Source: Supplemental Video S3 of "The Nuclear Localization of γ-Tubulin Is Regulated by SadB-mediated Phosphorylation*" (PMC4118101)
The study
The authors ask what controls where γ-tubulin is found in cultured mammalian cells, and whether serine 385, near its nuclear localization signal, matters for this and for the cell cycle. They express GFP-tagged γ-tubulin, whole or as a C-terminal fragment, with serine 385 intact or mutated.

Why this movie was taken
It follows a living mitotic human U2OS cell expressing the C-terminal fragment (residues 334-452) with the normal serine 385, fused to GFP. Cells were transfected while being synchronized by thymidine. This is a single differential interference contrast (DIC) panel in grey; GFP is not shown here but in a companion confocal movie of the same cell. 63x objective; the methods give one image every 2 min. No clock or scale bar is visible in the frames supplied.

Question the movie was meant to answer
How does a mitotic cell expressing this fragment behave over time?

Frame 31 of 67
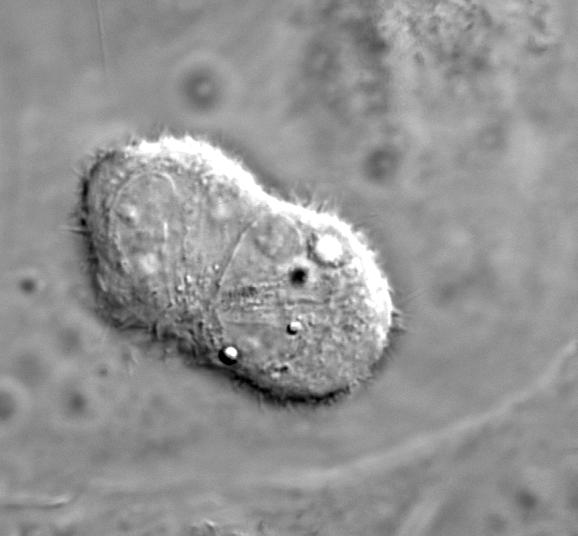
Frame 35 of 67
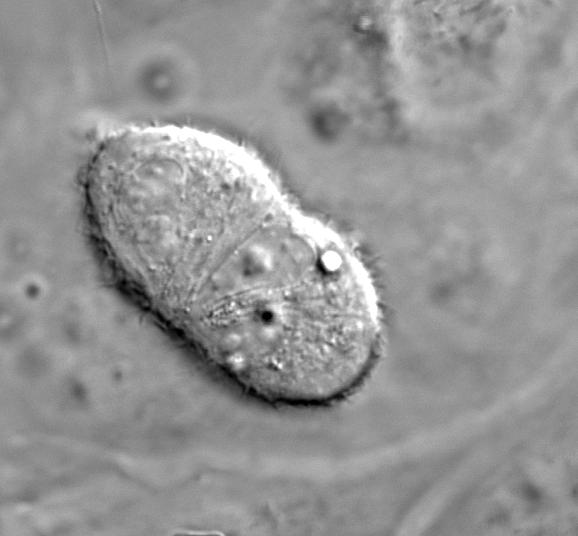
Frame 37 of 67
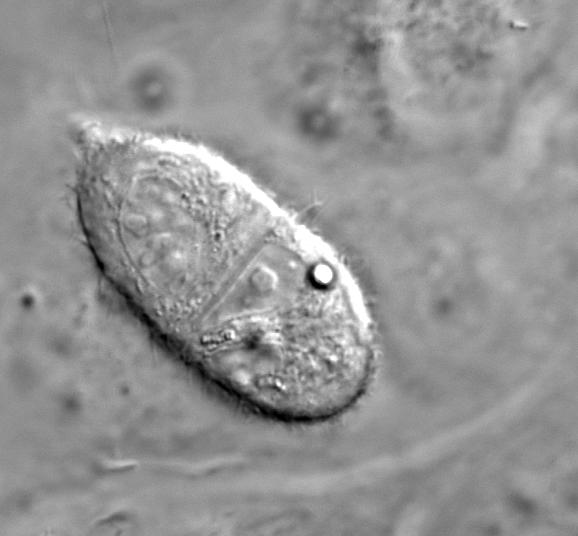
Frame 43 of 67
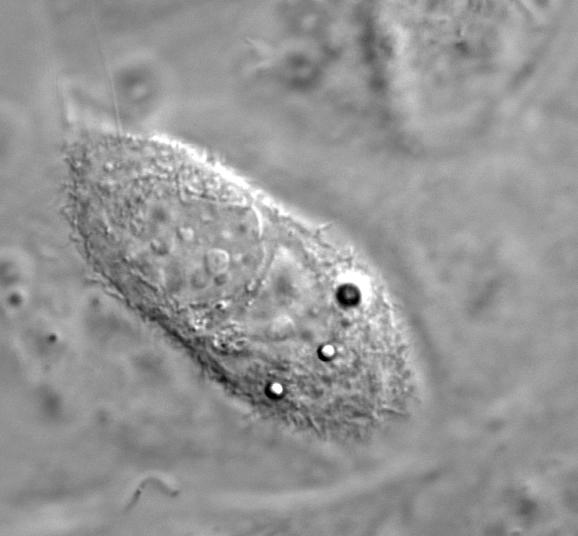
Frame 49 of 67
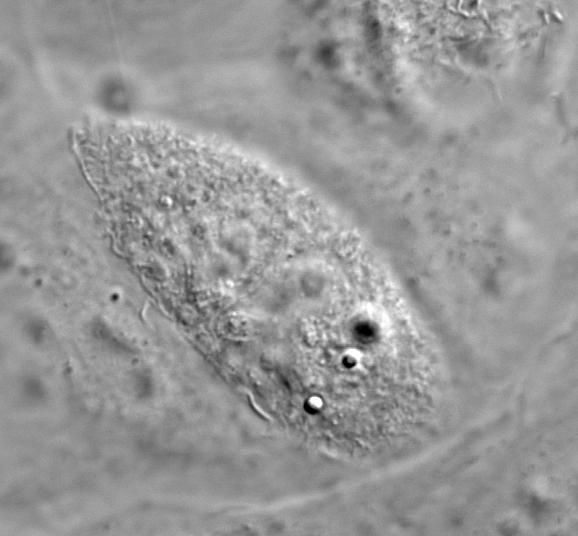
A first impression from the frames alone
A tapered bundle of aligned granules marks the future nuclear cleft long before the lobed nucleus is evident. Frames: rows of granules and fine striations run away from the border at 31-34 and taper toward its shaded end. A smooth wedge lies on one side of them, and rounded bodies are already visible on the other at 33-35. The row shortens into a compact cluster at 38-43, and at 57-67 that cluster sits in the bay between two nuclear lobes. Inference: the cleft was probably set during nuclear reassembly, by chromatin and envelope forming around a microtubule and organelle bundle, rather than by later indentation. Established: microtubules that persist or are badly cleared during envelope reformation can deform or lobe nuclei. γ-tubulin is reported to help organise lamin B1 around chromatin, so a fragment effect is possible but untested here.

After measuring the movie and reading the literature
Granules lie in one daughter's nuclear cleft
In one of two daughters of a single human cell division, a streak of granules lay between two parts of the nucleus and later sat in its notch as a clump, but the two parts were visible almost as soon as the streak and nothing shows that the streak made the notch.

What cannot be shown comes first. This is 1 of 2 daughters of one S385 division, and 0 of 2 daughters in the D385 division, one of them blurred. No microtubule, envelope or organelle marker exists in these files, so the cause of the cleft is untested. The one early test available, whether the chromatin is split at reassembly, came out against the first reader in the imaged plane.

The paired confocal movie S4 has 67 frames and its outlines fit the DIC movie, so this is the S385-fragment cell of S3.

What is seen. In the second daughter, granules collect near the contact with its sister from about frame 22-24, form a tapered row at 31-33, and shorten by 36-43 to a cluster that sits in the bay of a U-shaped nucleus at 52-67. DIC granularity is 26 against 9-11 in the lobes at frame 32 and 30 against 7-10 at 58, though weak at 33. Alignment exceeds cytoplasm only at 31-33 and 40-42. GFP supports the notch: 30 against 69 and 68 at frame 42, and lower than both lobes at 54-67; at 33, 36 and 50 it does not separate cleanly. Late on, the granules are not just lying over an intact nucleus.

What is overstated. The upper lobe is outlined at 31-33 and bodies lie on the other side by 33-35. The streak leads by a few minutes at most.

Why cause stays open. The region beyond the granules is filament-filled at 34-38, filament-free at 40-42 and smooth nucleus by 50-58, which suggests a notch becoming shallower. But it held no filaments at 33, some at 46, and its texture does not change before 50; a focus shift could explain it. The row appears about 38 min after anaphase, while at 13-19 chromatin is one compact mass without a gap. Between 20 and 30 neither channel resolves the nucleus.

The granules carry almost no GFP filaments; one or two puncta sit among them. A Golgi, lysosome and centrosome cluster in a nuclear bay is the ordinary reading, but inferred. In the upper D385 daughter granules lie beside an uncleft nucleus, so such a cluster is not enough to make a cleft.

The paper says these cells 'divided normally'; Figure 8 and the supplement do not show the cleft. Lobed nuclei from misplaced microtubules at mitotic exit are documented, with a nocodazole test. What is new is one DIC example.

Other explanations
1. Cleft imposed during nuclear reassembly by a persistent microtubule/organelle bundle (first reader; about 15%). For: alignment at 31-33; lobes look separate as soon as visible. Against: the row appears about 19 frames (38 min) after anaphase (frame 12), whereas envelope reformation normally takes around 10 min (established knowledge); chromatin of daughter 2, seen as GFP exclusion, is one compact curved mass at 13-19 and the filament-free zone is undivided at 20-22. Another plane is not excluded.
2. Indentation after envelope closure, by centrosome/microtubules or organelles, between about frames 22 and 31 (about 15%). For: undivided early zone; filaments enter at 22-28. Against: indentation of a round outline is never seen.
3. Granules above or below an uncleft nucleus (about 3% for late frames; not excluded before about 40). Against: GFP notch at the same place at 54-67.
4. Doughnut-like nucleus or transiently separate nuclei (about 7%). Late GFP shows a connected U shape, so not two nuclei at the end.
A gamma-tubulin-fragment effect is untested: no control cell, sister daughter without a cleft, no bulk GFP enrichment on the row.

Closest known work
Nearest opened: PMC4350100 (matched passages). YB-1 knockdown leaves non-centrosomal microtubules at telophase, impairs envelope reassembly and gives lobulated nuclei in about 20% of cells; low nocodazole reduces them. Same: lobed nucleus arising at mitotic exit. Differs: knockdown in HeLa, cause tested. Left as new here: only a DIC view of a granule row occupying the later bay, in one daughter.
PMC10822581 (opened, matched passages): toroidal nuclei with a void containing cytosolic components. Differs: closed ring, no time course.
PMC8219688 (opened, matched passages): gamma-tubulin forms a boundary around chromatin during nuclear formation, citing a 2016 Heliyon paper not opened. Does not show this cleft.
Not opened, abstracts only: PMC6123723 (gamma-tubulin and mitochondria), PMC13672370 (microtubule-driven deformation of soft nuclei). PMC8032240 was tried and is not available.

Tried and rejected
Orientation coherence as a lasting marker of a bundle: above null only at 31-33 and 40-42. GFP exclusion as a nuclear marker before about frame 40: nuclear and cytosolic levels too similar. DIC texture of the bridge region as a timing of lobe fusion: does not change until frame 50. First GFP display was saturated and redone. Texture-based cell masks for alignment were inflated by surface hairs and neighbouring GFP; replaced by boundary fitting. Late 'above 90' fractions in the lobes and at the bridge at 58 reflect rising nuclear GFP and were not read as filaments. No automated nuclear segmentation. Nine literature searches.

